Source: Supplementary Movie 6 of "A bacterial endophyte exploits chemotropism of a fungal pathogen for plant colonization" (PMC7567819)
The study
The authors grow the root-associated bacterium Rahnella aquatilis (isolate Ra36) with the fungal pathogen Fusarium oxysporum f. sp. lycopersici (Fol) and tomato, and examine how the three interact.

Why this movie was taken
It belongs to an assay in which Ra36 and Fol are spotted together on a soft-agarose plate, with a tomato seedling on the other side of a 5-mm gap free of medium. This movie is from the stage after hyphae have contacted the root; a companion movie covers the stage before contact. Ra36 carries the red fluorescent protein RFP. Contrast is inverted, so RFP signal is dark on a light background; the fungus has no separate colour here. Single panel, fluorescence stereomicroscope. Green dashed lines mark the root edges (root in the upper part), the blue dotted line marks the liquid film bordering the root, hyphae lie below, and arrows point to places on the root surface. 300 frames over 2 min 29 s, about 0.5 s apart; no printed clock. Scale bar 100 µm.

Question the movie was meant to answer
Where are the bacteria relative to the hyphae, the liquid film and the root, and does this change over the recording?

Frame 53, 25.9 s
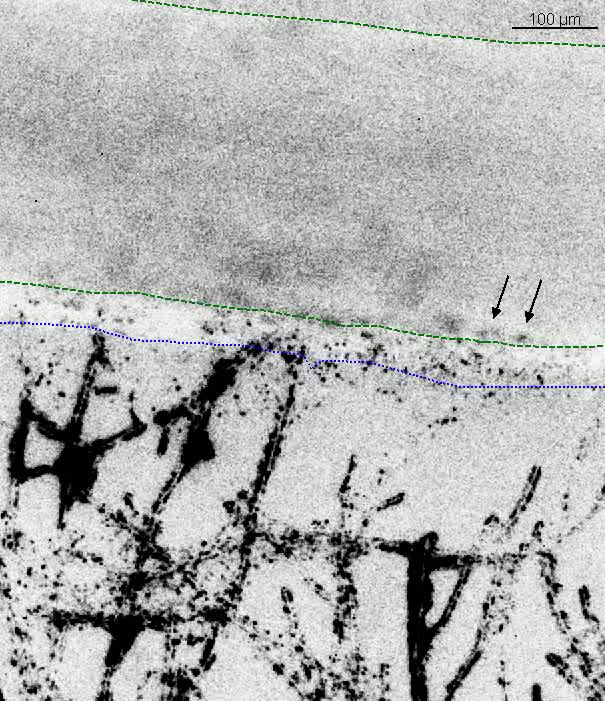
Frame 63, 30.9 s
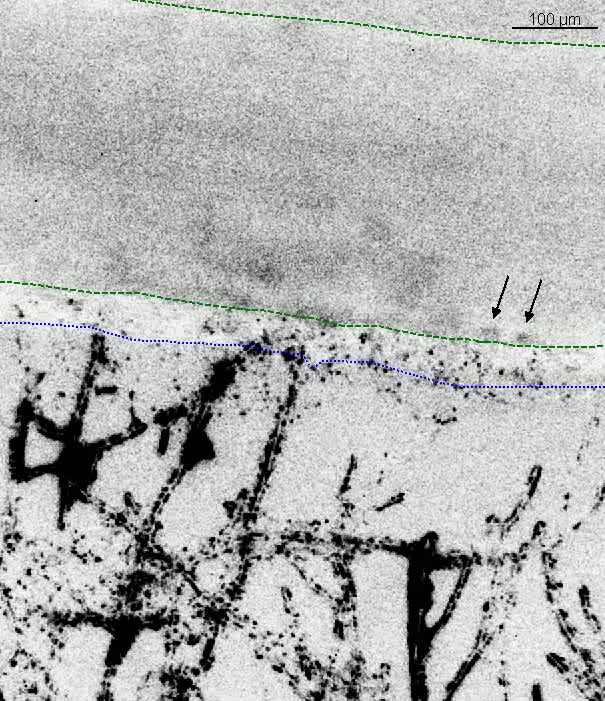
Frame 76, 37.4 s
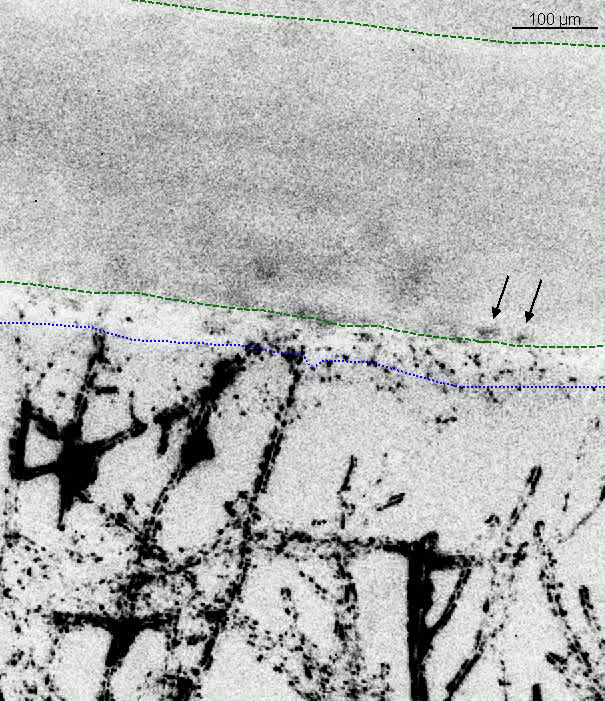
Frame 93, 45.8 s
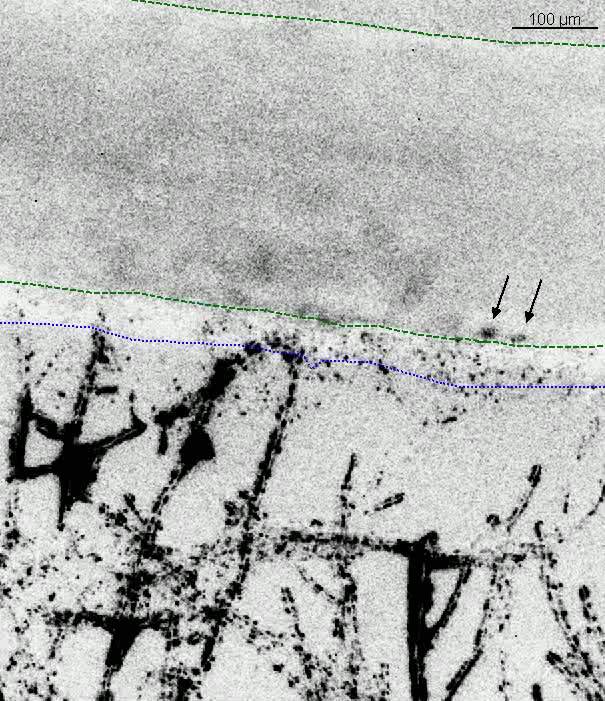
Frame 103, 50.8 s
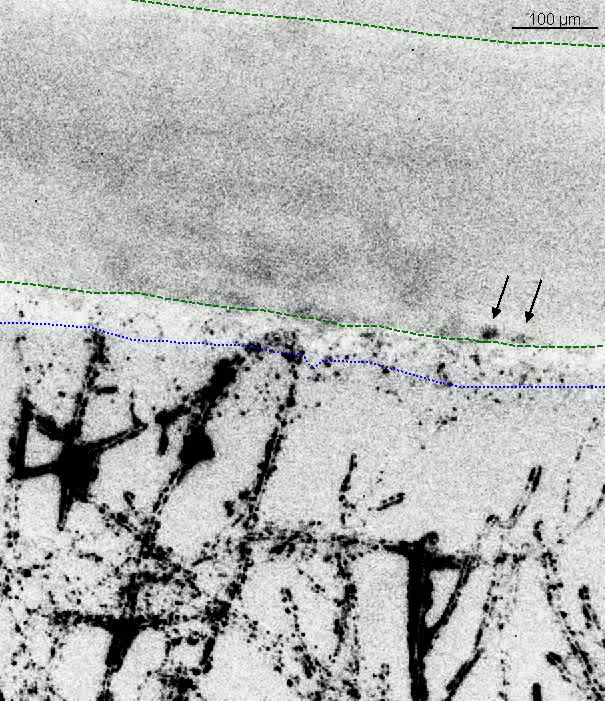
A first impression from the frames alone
Ra36 builds up on the root far from the densest hyphal contacts. Shown: coated hyphae meet the root film mainly at the central contacts, but the sharpest lasting root patches form at the arrowed sites, more than 200 µm further along the root by the scale bar. The root edge in between gains only softer patches. Inference: the landing place is probably set by the root (an epidermal groove, an exudate source, a wound or a wetter spot) or by film geometry, not just by where the fungus delivers cells. Sharper focus at the root's edge could exaggerate the difference.

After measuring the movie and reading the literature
Bacteria settle in patches along the root
In one movie, bacteria brought to a tomato root by fungal threads collected in several patches on the root; the two arrowed patches, 221–256 µm from the main visible contact, look sharpest, but a blurrier patch closer to that contact gained more total signal, and no bacterium was followed all the way from the contact to the arrows.

What could not be shown comes first. No bacterium was followed from the central hyphal contact to the arrowed sites: 0 of 1237 tracks span that stretch, most last only seconds, and arrivals do not exceed departures at either arrow. Depth, fungal position and root surface structure are not recorded. This is one root in one movie.

Once Fusarium hyphae touch the tomato root, Ra36 fills the liquid film beside it. The first reader noticed that the sharpest root patches form at two arrowed places away from the main contacts, and inferred that the root or film sets the landing place.

The patches are real, 2 of 2. Both are faint at the start. The left one doubles between about 30 and 50 s, rises to about 75 s and persists. Gains far exceed sham boxes; the film is not spliced, drift is under a pixel and slow sharpening cannot make such a step. They lie 221 and 256 µm from the central contact. In the narrow strip inside the root edge, raw signal does not rise beside any of three dense contacts, so within that strip the reader was right.

The wider contrast is weaker. Seven root areas gain under every background treatment. The largest gain, 2.5–3 times that of the left arrowed patch, is a blurred patch 154 µm from the central contact; another, 124 µm away, gains about as much as the left arrow. These probably lie higher on the curved root, out of focus (inference). Hyphae are also nearer than they seemed: visible tips lie 108 and 160 µm from the left arrow, though none visibly crosses the film to it. An uncoated hypha cannot be excluded.

The film holds moving bacteria throughout. Net drift toward the arrows is weak, about 1–2 µm/s in places, absent in shuffled frames, but it neither starts at the contact nor stops at the arrows. The surplus of long rightward runs, 20 to 2, shrank to 19 to 9 under slightly different settings. I do not rest the case on flow.

My reading: spreading through a shared film, then patchy retention. Patches and film traffic are seen; origin and holding cause are untested.

The paper already states accumulation at these arrows but I found no mapping against contacts in what I read; its Supplementary Fig. 3b shows clustered bacteria without comment. Hotspots at cell junctions and around root hairs are known for Bacillus on lettuce roots. What is left as new is small: a rapid, patchy instance after fungal delivery.

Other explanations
(1) Hidden or nearby hyphae deliver cells at the arrows (about 20%). For: visible tips 108 and 160 µm from A1; no fungal channel; Fig. 4c shows a GFP hypha with little bacterial signal after contact. Against: no filament crosses the film to A1 in minimum, median or percentile projections.
(2) Film flow or film geometry gathers cells (about 15%). For: mean drift of +0.8 to +2.0 µm/s at x=200–430 against 0.10±0.31 (SE) in shuffled frames; 20 right and 2 left among 22 runs over 60 px. Against: a second tracking with slightly different settings gave 19 right and 9 left, so the ratio is not stable; drift is about zero at 430–530 (+0.3, intervals span zero) yet +1.7 at 530–605, and also rightward left of the contact, so there is no convergence on the arrows.
(3) Focus or optics create the patches (about 5%). For: sharpness rises gradually. Against: the A1 rise is abrupt. Focus may still explain why A1 looks sharper than other patches (inference).
(4) Other or unresolved, such as redistribution of cells already on the root (about 5%). Growth in place is implausible within a minute (established knowledge).

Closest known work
Nearest opened: PMC11574552 (passages). Live imaging of B. subtilis on lettuce roots shows motile groups and biofilm hotspots at particle contacts, root cell junctions and around root hairs. Same: discrete root colonization sites. Differs: no fungus, transparent soil, longer times. Left as new: only that, in one movie, patches form within about a minute after delivery by fungal hyphae and do not sit at the densest contacts in the edge strip.
PMC7567819 (source, opened): accumulation on the root, same arrows; no mapping against contacts.
PMC9476585 (passages): motile cells disperse along thin films, thick films carry flow; 3D-printed, no root.
PMC13637486 (passages): P. putida accumulates at liquid-film boundaries on Pythium hyphae; no root landing in the passages read.
PMC7174594 (passages): cites B. subtilis chemotaxis to the root elongation zone.
PMC5137498: keyword search matched nothing, so nothing is taken from it.

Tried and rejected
Focus or drift as cause of the A1 rise: rejected. Saturation: small at A1. Flow converging on the arrows: suggested by correlation peaks, not upheld by tracking, and the long-run direction ratio changed from 20:2 to 19:9 with settings. Delivery from centre to arrows by single tracks: 0 of 1237, and no net arrival excess at A1 or A2; short tracks make this a weak negative, and sham film positions showed similar traffic (19 in, 16 out at x=400). Film spot counts almost flat although mean signal fell. Faint patches at x=80 (sign reverses), 125 and 310 (raw gain near zero) depend on the bleaching correction and are not counted. High-pass variance did not tell settled from swimming cells.

